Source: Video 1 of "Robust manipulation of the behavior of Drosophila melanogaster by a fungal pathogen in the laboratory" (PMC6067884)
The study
The authors isolated a strain of the fungus Entomophthora muscae ('Berkeley') from wild Drosophila, set up infection of laboratory Drosophila melanogaster with it, and follow infected flies by observation, activity recording, histology and RNA sequencing.

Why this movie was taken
It is part of the basic description of infected flies on their last day of life. It shows one wild-type (CantonS) adult exposed to the fungus, late in infection. It was recorded with a phone (Nexus 5x) through the eyepiece of a dissecting microscope, so the fly lies in a bright round field with a dark surround; the orange and pink patches look like reflections. The fly appears to be seen from its underside. Single panel, ordinary light, natural colours, no fluorescent marker. Capture and playback are in real time; no clock or scale bar is visible in the frames supplied. Many frames in the file are repeats (about 496 distinct of 5942). The text supplied does not say how long before death filming began.

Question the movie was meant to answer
What movements, if any, does an infected fly make at this stage, with which body parts, and in what manner?

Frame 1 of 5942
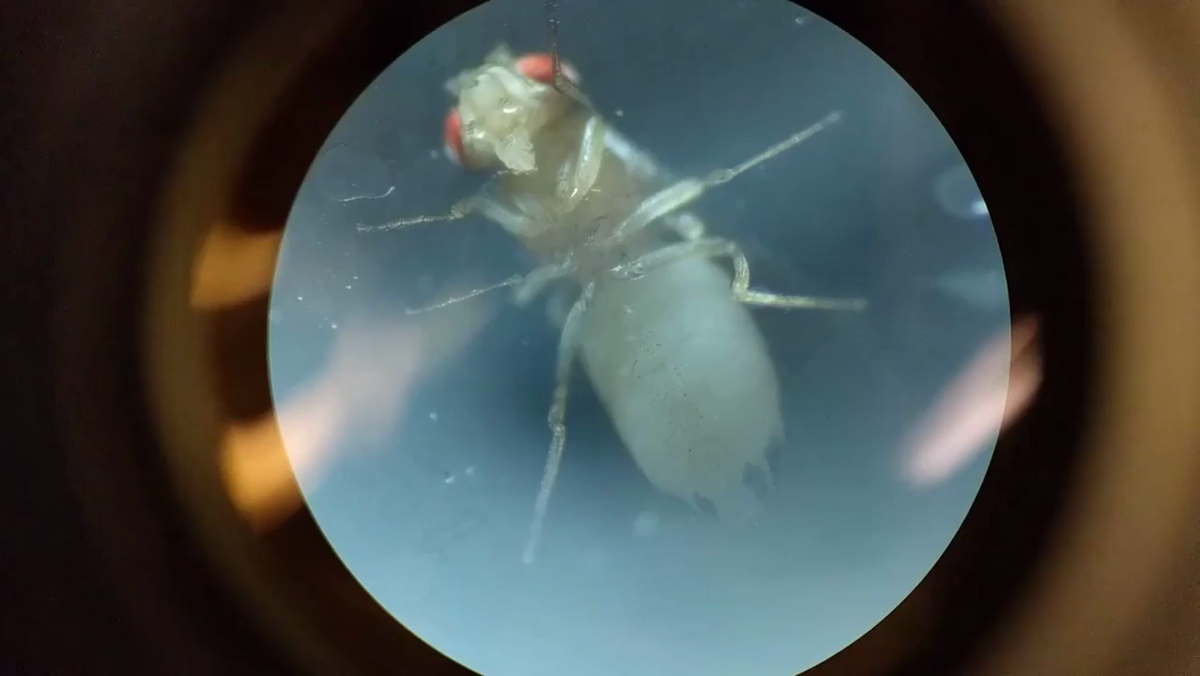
This is a living Drosophila adult whose body is shared with a fungus, *Entomophthora muscae*. In other work, the fungus enters through the cuticle, multiplies in the hemolymph and consumes the fat body, and invades the nervous system early. Around sunset on the last day, flies typically climb, extend the proboscis and become glued down by its secretions, then raise their wings before conidiophores break through the abdomen.

Normally, motor neurons in the subesophageal zone drive muscles that swing out the rostrum, unfold the haustellum and spread the labellum, usually as a brief feeding reflex. Thoracic circuits drive the legs. The movie asks which of these motor systems still work, and how.

Here the fly shows its underside, with most legs splayed and the labellum visible beneath the head, pointing back toward the thorax; one frame cannot say whether the proboscis is being extended. The abdomen is full, pale and rather uniformly opaque, consistent with fungal cells filling it, though fat or eggs could contribute. No conidiophores band the visible abdomen, so the fungus does not appear to have emerged there. The posture suggests that the fly has stopped walking, but whether it is paralysed, weak or just resting against the surface must come from movement.

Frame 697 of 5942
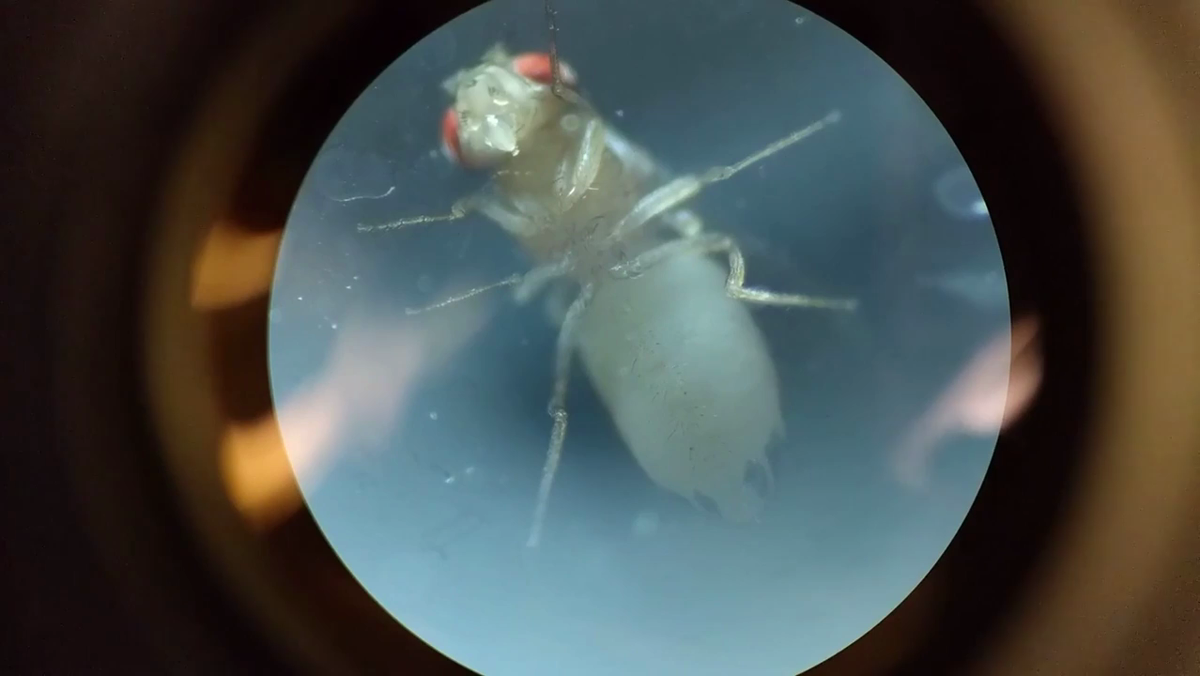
The fly still drives its mouthparts while its legs hardly move. For about 650 frames the proboscis is held out toward the thorax, its tip repeatedly drawing in part way and pushing back out again, and the labellum narrows from ragged lobes to a smooth leaf. Then, within about 10 frames, it snaps back to a short, smooth wedge close beneath the head and stays there. The head barely shifts, so the proboscis itself has moved, most likely folding back at the rostrum and haustellum, although an extended proboscis swung toward the viewer would also look shortened.

The opening posture was therefore an extension held far longer than the withdrawal took. The small in-and-out movements on top of it suggest that motor neurons in the subesophageal zone keep adjusting protractor and retractor muscles rather than simply locking one position.

The front and middle legs stay planted. The hind tarsi creep slightly inward and the abdomen tip shifts a little, so the hind body is not rigidly fixed, but no leg steps. Walking output therefore seems suppressed or too weak, while the feeding motor system is spared; the fungus may be altering its drive.

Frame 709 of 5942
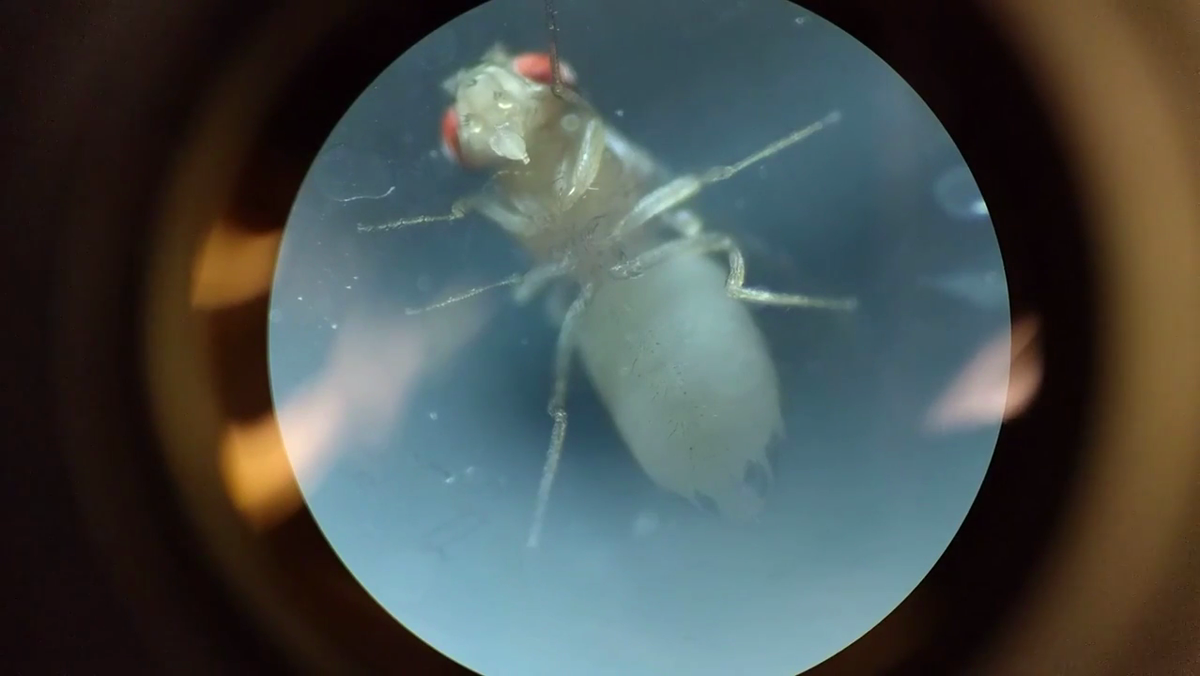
The fly pushes its proboscis out again, so the short wedge was a passing phase and the mouthparts can move both ways. Within a dozen frames, probably under a second, the wedge gives way to a leaf-shaped labellum on a distinct stalk, reaching back toward the thorax much as it did at the start. The eyes and head capsule stay put, so the movement is within the proboscis.

The speed and reversal favour muscle contraction over slow swelling from fungal growth. Probably motor neurons in the subesophageal zone fire the rostrum protractor and haustellum extensors. Hemolymph pressure could help, but the abdomen does not visibly change shape. Whether the labellar lobes also spread is unclear.

The legs hold their positions, so this is not part of a general struggle. No food is visible at the labellum, so the drive may be internal, perhaps altered by the fungus, although taste input from the surface cannot be excluded.

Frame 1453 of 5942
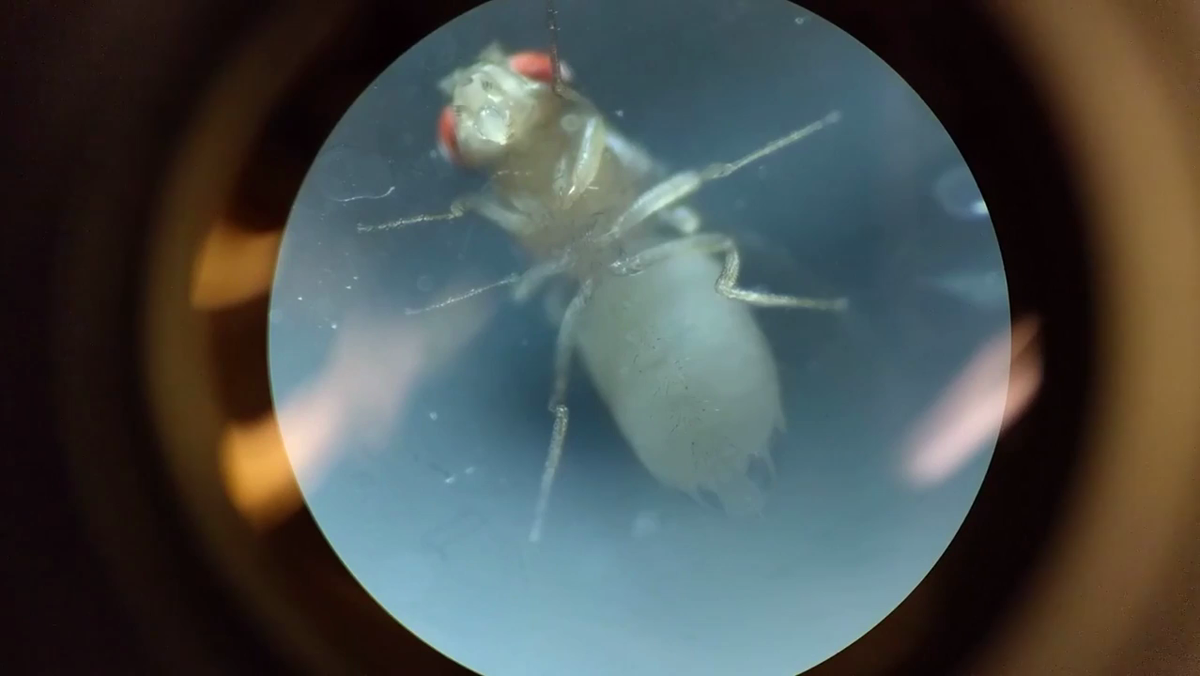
The fly is extending and withdrawing its proboscis repeatedly. From the short wedge beneath the head, the labellum darts back out toward the thorax about seven times, each stroke over within some 10 to 20 frames. The early strokes come every 40 to 90 frames; the last full one reaches farthest, baring the stalk, and about 250 frames then pass without another. A single reflex cannot explain this. Premotor circuits in the subesophageal zone probably keep alternately recruiting the proboscis protractors and retractors, perhaps because fungal invasion or failing physiology alters their drive, and that drive is thinning out. Between strokes the resting wedge also shrinks to a compact, rounded patch, which fits fuller retraction or a labellum tilting toward the viewer.

Because the labellum moves freely, it is not yet glued down. In other infected flies such extensions precede attachment by sticky secretions (PMC10259475), but no secretion or attachment is visible here.

The head tilts slightly, and the hind tarsi and abdomen tip draw in a little further, so the fly retains weak movement elsewhere. The front and middle legs stay planted, still without a step, and the visible abdomen shows no emerging conidiophores.

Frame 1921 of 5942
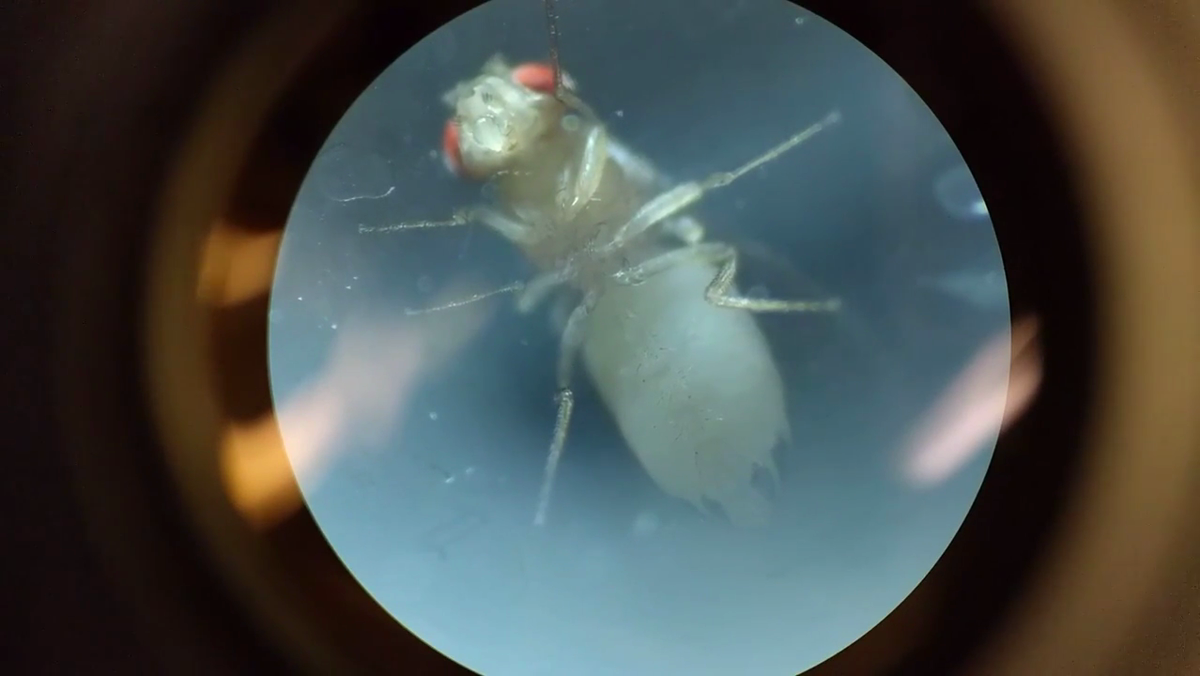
The whole fly now slips rearward over its planted feet, and its proboscis activity shrinks to small flicks. The slip begins some 60 frames into the interval and takes about 100 frames. Head, labellum, thorax and abdomen all move together by about a tenth of the head's width and then stop, while the front and middle tarsi almost hold their places. The leg joints must be changing angle, either through low muscle activity or through slack muscles yielding to gravity. The hind tarsi keep drawing in for the rest of the interval.

The labellum mostly remains a compact patch beneath the face, but it pushes out a little and returns at least twice, most clearly about 40 frames before the end. Just after that last flick it changes into a rounder disc, as if its lobes were seen end-on against the surface. During the slip it travels with the head past fixed marks, so it was then still free.

Feeding motor drive is therefore weak rather than absent, with no full extension and walking still missing.

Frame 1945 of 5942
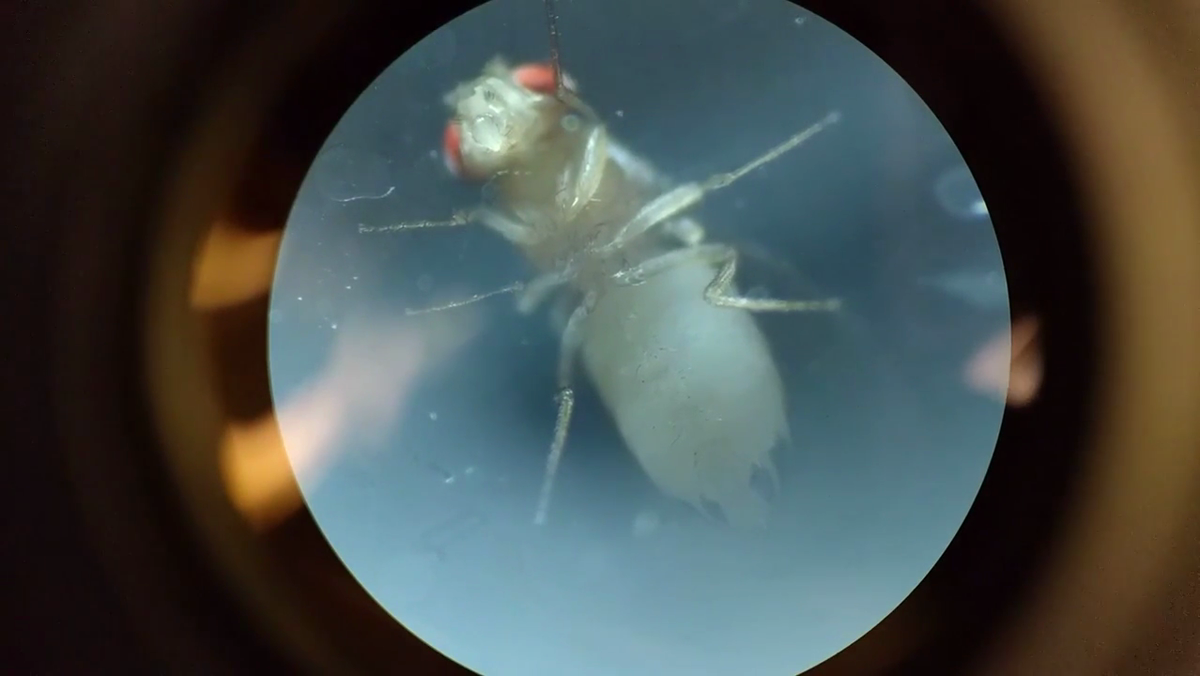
The fly is holding still, with no clear proboscis stroke, leg step or further body shift in this short interval. The labellum stays a compact patch beneath the face. Its surface and the abdomen tip look slightly different, but the lighting changes at the same time, so neither is firm evidence of muscle contraction. All visible tarsi keep their places, and the head and thorax stay where the earlier slow slide left them.

The interval is about twice as long as the one in which the proboscis swung out earlier, so a full extension would have had time to occur. Its absence supports a pause between bouts, with the proboscis motor neurons probably quiet or driving the muscles too weakly to move it. Such a brief rest cannot separate a normal gap from fatigue or failing neural control, and does not show that the fly has died or become glued down.

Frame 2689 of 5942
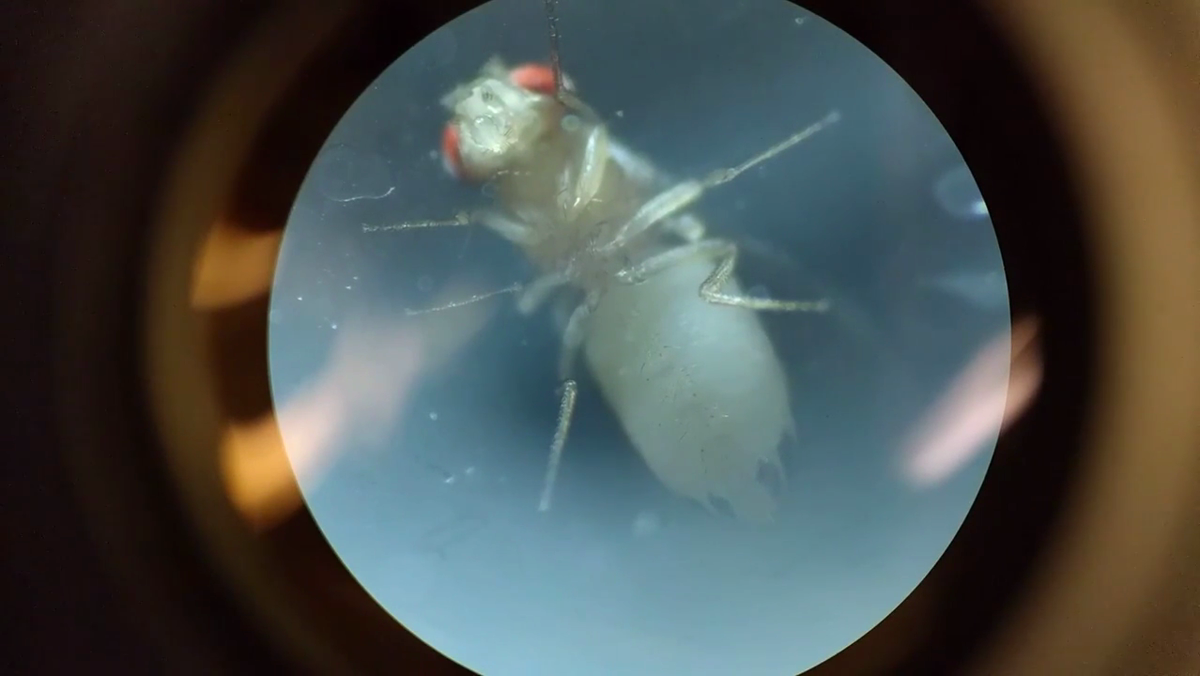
The fly's hind legs keep drawing in slowly while the proboscis stays compact beneath the face. Both hind tarsi end slightly nearer the body, with their tips pulled inward and no lift or swing, and the abdomen shifts a little. The middle tarsi hold their places and a front tarsus barely slips, so this is creep over the surface rather than stepping. Weak, sustained flexor activity probably causes it, though elastic recoil of slackening joints could do the same.

The labellar disc makes one slight shift about 90 frames in and then keeps its place through the rest of the interval. The interval is as long as the one that held about seven strokes, yet it contains none, so the feeding motor drive has really fallen quiet, or the labellum now rests against something that holds it. With the head also almost still, these two cannot be told apart. The visible abdomen remains full, without emerging conidiophores. Neither death nor attachment can be inferred from this quiet.

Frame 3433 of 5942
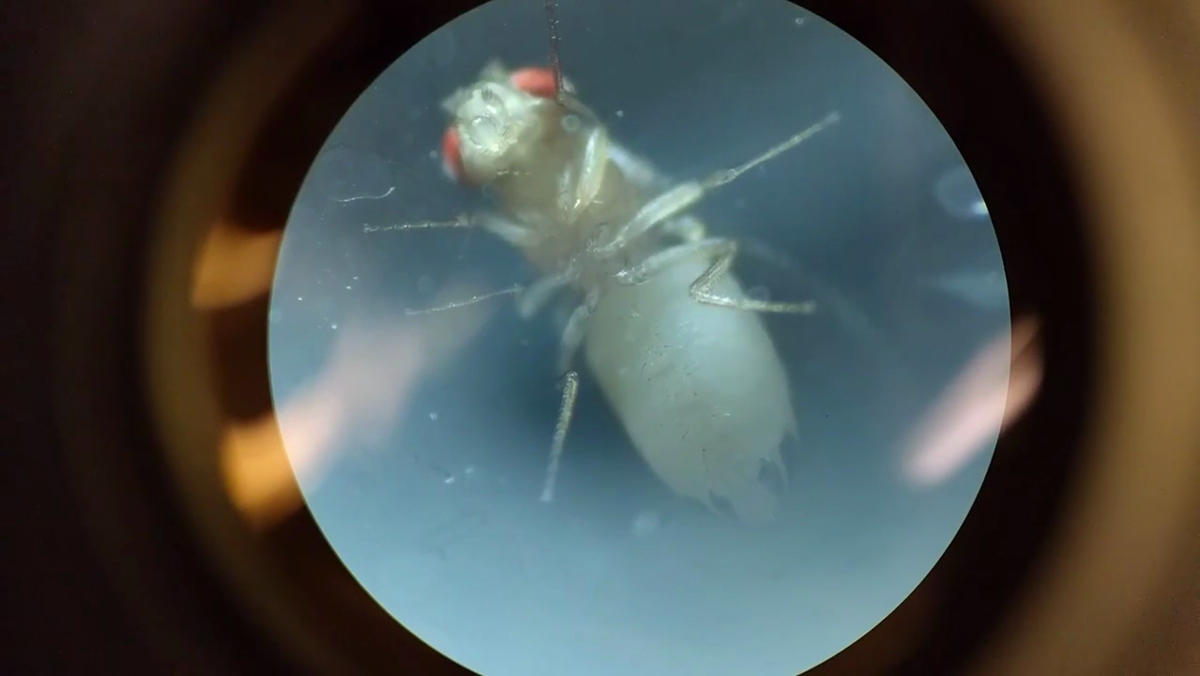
The fly's hind legs keep folding slowly while its walking and large proboscis strokes remain absent. On the clearer side, the knee stays nearly in place as the tibia swings in toward the femur and draws the tarsus after it. This places the movement mainly at the femur-tibia joint. The opposite hind tarsus also draws in, without any visible lift or step.

The gradual, one-way course fits weak tonic activity in the tibial flexors outlasting extensor drive. Passive joint recoil as muscle tone fades would look much the same, so the creep alone does not prove that leg motor neurons are firing. The middle tarsi hold their places and a front tarsus barely slips.

The labellum remains a compact disc and makes no stroke in a second long interval, so the feeding drive has declined. Its slight shift within the face has a different source from the earlier strokes. The face creeps a little rearward while the disc keeps its place on the surface. The offset is small, so this is only a first hint that the tip may be held. No conidiophores have emerged on the visible abdomen.

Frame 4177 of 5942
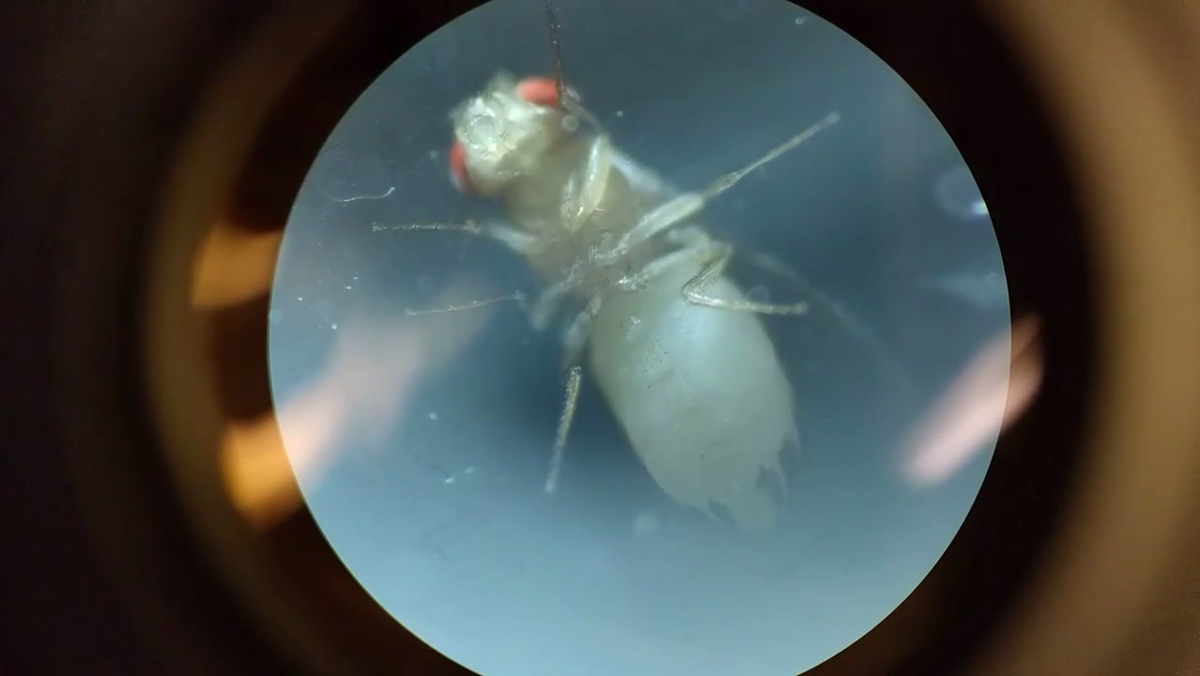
The fly's body is sagging or being drawn rearward again over its middle feet, and its legs are folding further without a step. The head moves gradually rearward and turns by a few degrees, with a quicker shift about three quarters of the way through, while both middle tarsi stay in place. One front tarsus slides toward the body, so that foot is being dragged or flexed inward rather than lifted and swung.

On the clearer side, the hind knee now shifts with the tibia and tarsus. The inward drift therefore probably involves joints near the leg base as well as the femur-tibia joint. Weak flexor tone could cause this, but movement involving several joints and a slipping foot fits general loss of tone under gravity equally well.

The labellum does not travel with the head. The near eye moves rearward by almost a tenth of the head's width, whereas the labellar disc keeps its place on the surface and so ends nearer the front of the face. A tip held by the surface would do this; a slight proboscis movement that happened to match the head's drift could mimic it. No stroke and no secretion are visible, and no conidiophores show.

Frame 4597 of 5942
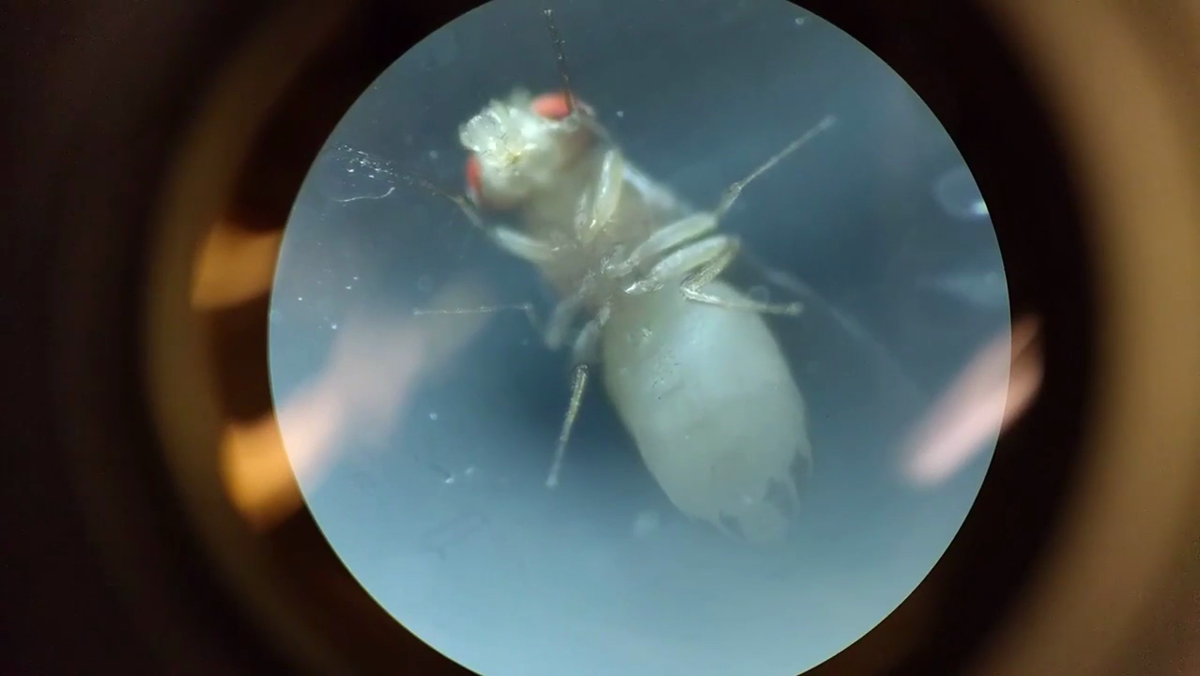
The fly can still move a leg actively: one foreleg, quiet until now, swings forward. After lying out to the side for more than half the interval, its tarsus is thrown obliquely ahead of the head within about 10 frames. It then slides slowly back, and about 140 frames later the leg lifts and swings forward again. These protractions run against the body's rearward drift, so sagging cannot explain them. Thoracic motor neurons probably fired the leg's promotor or extensor muscles. The other legs do not follow, so these are isolated steps rather than walking, and they weaken the earlier idea of general loss of tone.

Where the foot lands, on surface that was clear before, it leaves a patch of bright droplets and drag trails that stay when the foot lifts. In other insects the tarsal pads secrete an adhesive fluid (PMC8545753), so these are probably footprints of a foot that grips and then slips.

The head and thorax shift further rearward, and the opposite front tarsus slides with them. The labellum stays in place on the surface, so the retreating face brings it to the head's front edge. This is better evidence that the tip is held, because the head has now moved well past it.

